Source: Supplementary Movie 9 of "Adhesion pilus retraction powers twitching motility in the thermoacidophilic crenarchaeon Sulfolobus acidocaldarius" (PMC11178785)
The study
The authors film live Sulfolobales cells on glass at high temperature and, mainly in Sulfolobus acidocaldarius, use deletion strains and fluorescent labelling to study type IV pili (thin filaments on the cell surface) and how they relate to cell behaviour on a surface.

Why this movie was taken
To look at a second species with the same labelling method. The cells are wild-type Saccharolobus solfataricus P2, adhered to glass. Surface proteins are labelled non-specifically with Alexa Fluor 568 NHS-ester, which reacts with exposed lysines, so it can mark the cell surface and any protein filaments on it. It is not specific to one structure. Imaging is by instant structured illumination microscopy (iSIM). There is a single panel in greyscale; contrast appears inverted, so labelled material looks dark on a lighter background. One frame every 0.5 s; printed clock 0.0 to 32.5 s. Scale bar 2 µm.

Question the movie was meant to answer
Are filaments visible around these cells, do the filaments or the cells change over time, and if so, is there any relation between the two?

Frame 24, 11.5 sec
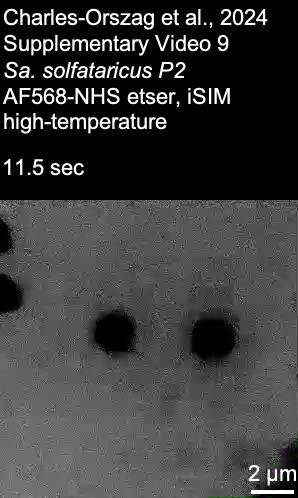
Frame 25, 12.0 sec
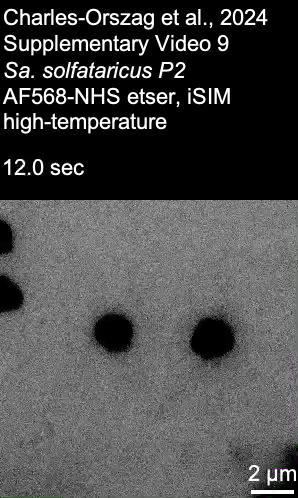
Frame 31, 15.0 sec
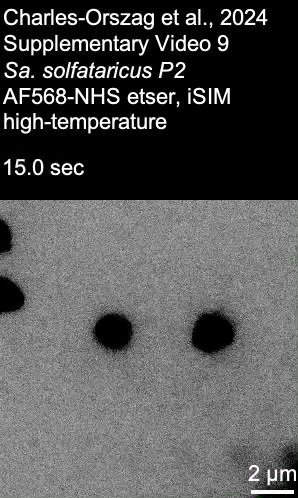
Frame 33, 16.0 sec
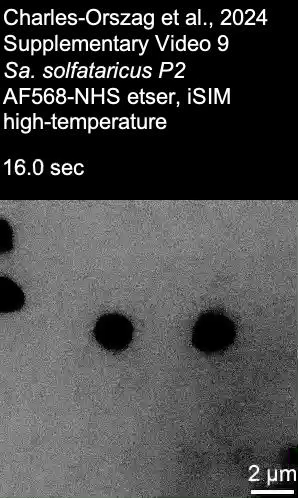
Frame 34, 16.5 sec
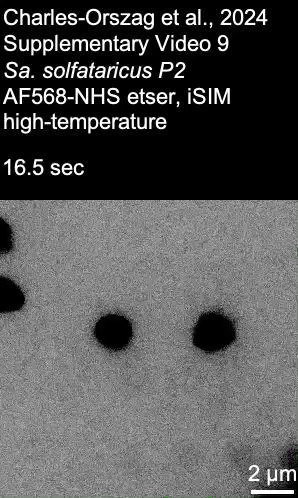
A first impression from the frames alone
The cell starts to move as a leading mark appears and a long-lived trailing streak fades. Seen: the streak keeps one line on the glass from 0 s to about 14 s, and the cell is almost still for the first 12 s. A faint mark appears beyond the upper side at about 12.5 s. The cell begins moving at about 13 s, and the streak loses much of its contrast by 15-17 s. A diffuse patch of label near the corner cell does not fade with it. Known: type IV pili can pull cells, and Aap pili of S. acidocaldarius are reported to power twitching. Inference: two opposed filaments may have held the cell in balance until the trailing one let go, was withdrawn or left focus. It is one sequence near the noise, and no filament is seen joining the cell or shortening.

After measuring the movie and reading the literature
Cell moves before its trailing streak fades
In one event, a heat-loving archaeal cell began to creep while a faint filament-like streak was still at the contrast it had held for several seconds, and the streak dropped a few seconds later, so the movie does not show that a holding filament let go and set the cell moving.

The claim was that a cell is held between two filaments until the trailing one lets go. This is one cell and one event, and the clip cannot show cause: no filament is seen joining the cell or shortening, there are no raw data, and there is no pilus-free control in this species.

Two parts of the observation are real. The streak stands about seven standard deviations above 35 null lines in the first frames. The cell moves about 0.9 um while its neighbour stays still.

The proposed relation is not supported. Onset falls between 10.25 and 12.75 s, depending on the fitting window. Through frames 25-28 the streak is no weaker than in frames 20-24. It drops afterwards, at about frames 29-31, and no noise replicate of 35 puts the step at or before frame 26. A release that set the cell moving should come first. The first movement is also about 34 degrees off the streak axis. The leading mark is not an event at 12.5 s: label on that side is present from frame 1 and weakens with time.

Why the streak fades is less certain. About 60% of its contrast was lost before the cell moved, partly through compression. The single clean control, an unattached filament in Movie 2, also loses about half early on. That supports general fading for the early loss. It does not settle the late loss: the Movie 2 filament persists to the end, while this streak falls by a further 0.018, 3.7 null SDs, and is gone from frame 36. The neighbour's halo loses only about a fifth over that time. A real loss of the filament during the move is therefore nearly as likely as general fading. Two Movie 7 lines that I first used as controls are associated with cells and are withdrawn. Of three later steps, two begin with no clear streak, and one with a weak trace.

The source paper presents this movie as pilus retraction with motility. Its text and Fig. 2a already give movement after loss of attachment, and cells settling among several pili, in S. acidocaldarius. Supplementary Fig. 2 shows filaments shortening as cells move in that species, not in this one. The reviewers' reply mentions only a few events in Sa. solfataricus. Nothing new is shown here. The remaining question, whether a trailing filament is lost after movement starts, needs raw frames and many cells.

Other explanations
1. The trailing filament really retracts, detaches or leaves focus DURING the move (about 42%; nearly level with the best account). For: late drop 3.7 SD, beyond the halo's fading; net motion is away from the streak, near its axis. Against: peaks stay in place with no shortening; it follows onset, so it did not trigger it. 
2. Two opposed filaments in balance until the trailing one released (about 10%). For: label on both sides from frame 1. Against: no drop before or at onset in the one event; first movement is about 34 deg off the streak axis; slow start over about 3 s, no recoil. A partial release, or a filament in contact but still lying on the glass, is not excluded. 
3. New leading filament at 12.5 s (about 3%). Against: label was there from frame 1 and no line in frames 26-28. 
Stage drift is excluded by the static neighbour. Local focus change is not excluded.

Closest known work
PMC11178785 (source, opened): nearest; multi-pilus pulling, loss of attachment and resulting movement in S. acidocaldarius, with filaments visibly attached. This clip differs in species and in lacking visible attachment. PMC4263163 (opened, passages): pull and slingshot motions of P. aeruginosa, told apart by speed; same general pilus-driven stepwise motion, different organism, no filament seen here to release. PMC5385500 and PMC11178815 (not opened; search listing only). Searches in checks gave no tug-of-war in Sa. solfataricus. Left as new: nothing shown; only an untested order of events in one cell.

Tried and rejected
First tracker looked in the wrong place (fixed). Frames 17-19 and 33 were left out of binned streak values because of passing cells. My first draft counted two Movie 7 lines as unattached; wider views show one touching a cell and the other along a moving cell's path, as in Supplementary Fig. 2c, so both are withdrawn. I also said all later steps start with the streak near null: it is 0.017 before the frame 35 step, 0.003 before frame 40 and 0.009 before frame 53, so this holds for 2 of 3. The corner patch is broad and a weak control. Recompressing a synthetic streak was not done. A single onset window (frame 25.5) was replaced by the range over ten windows.

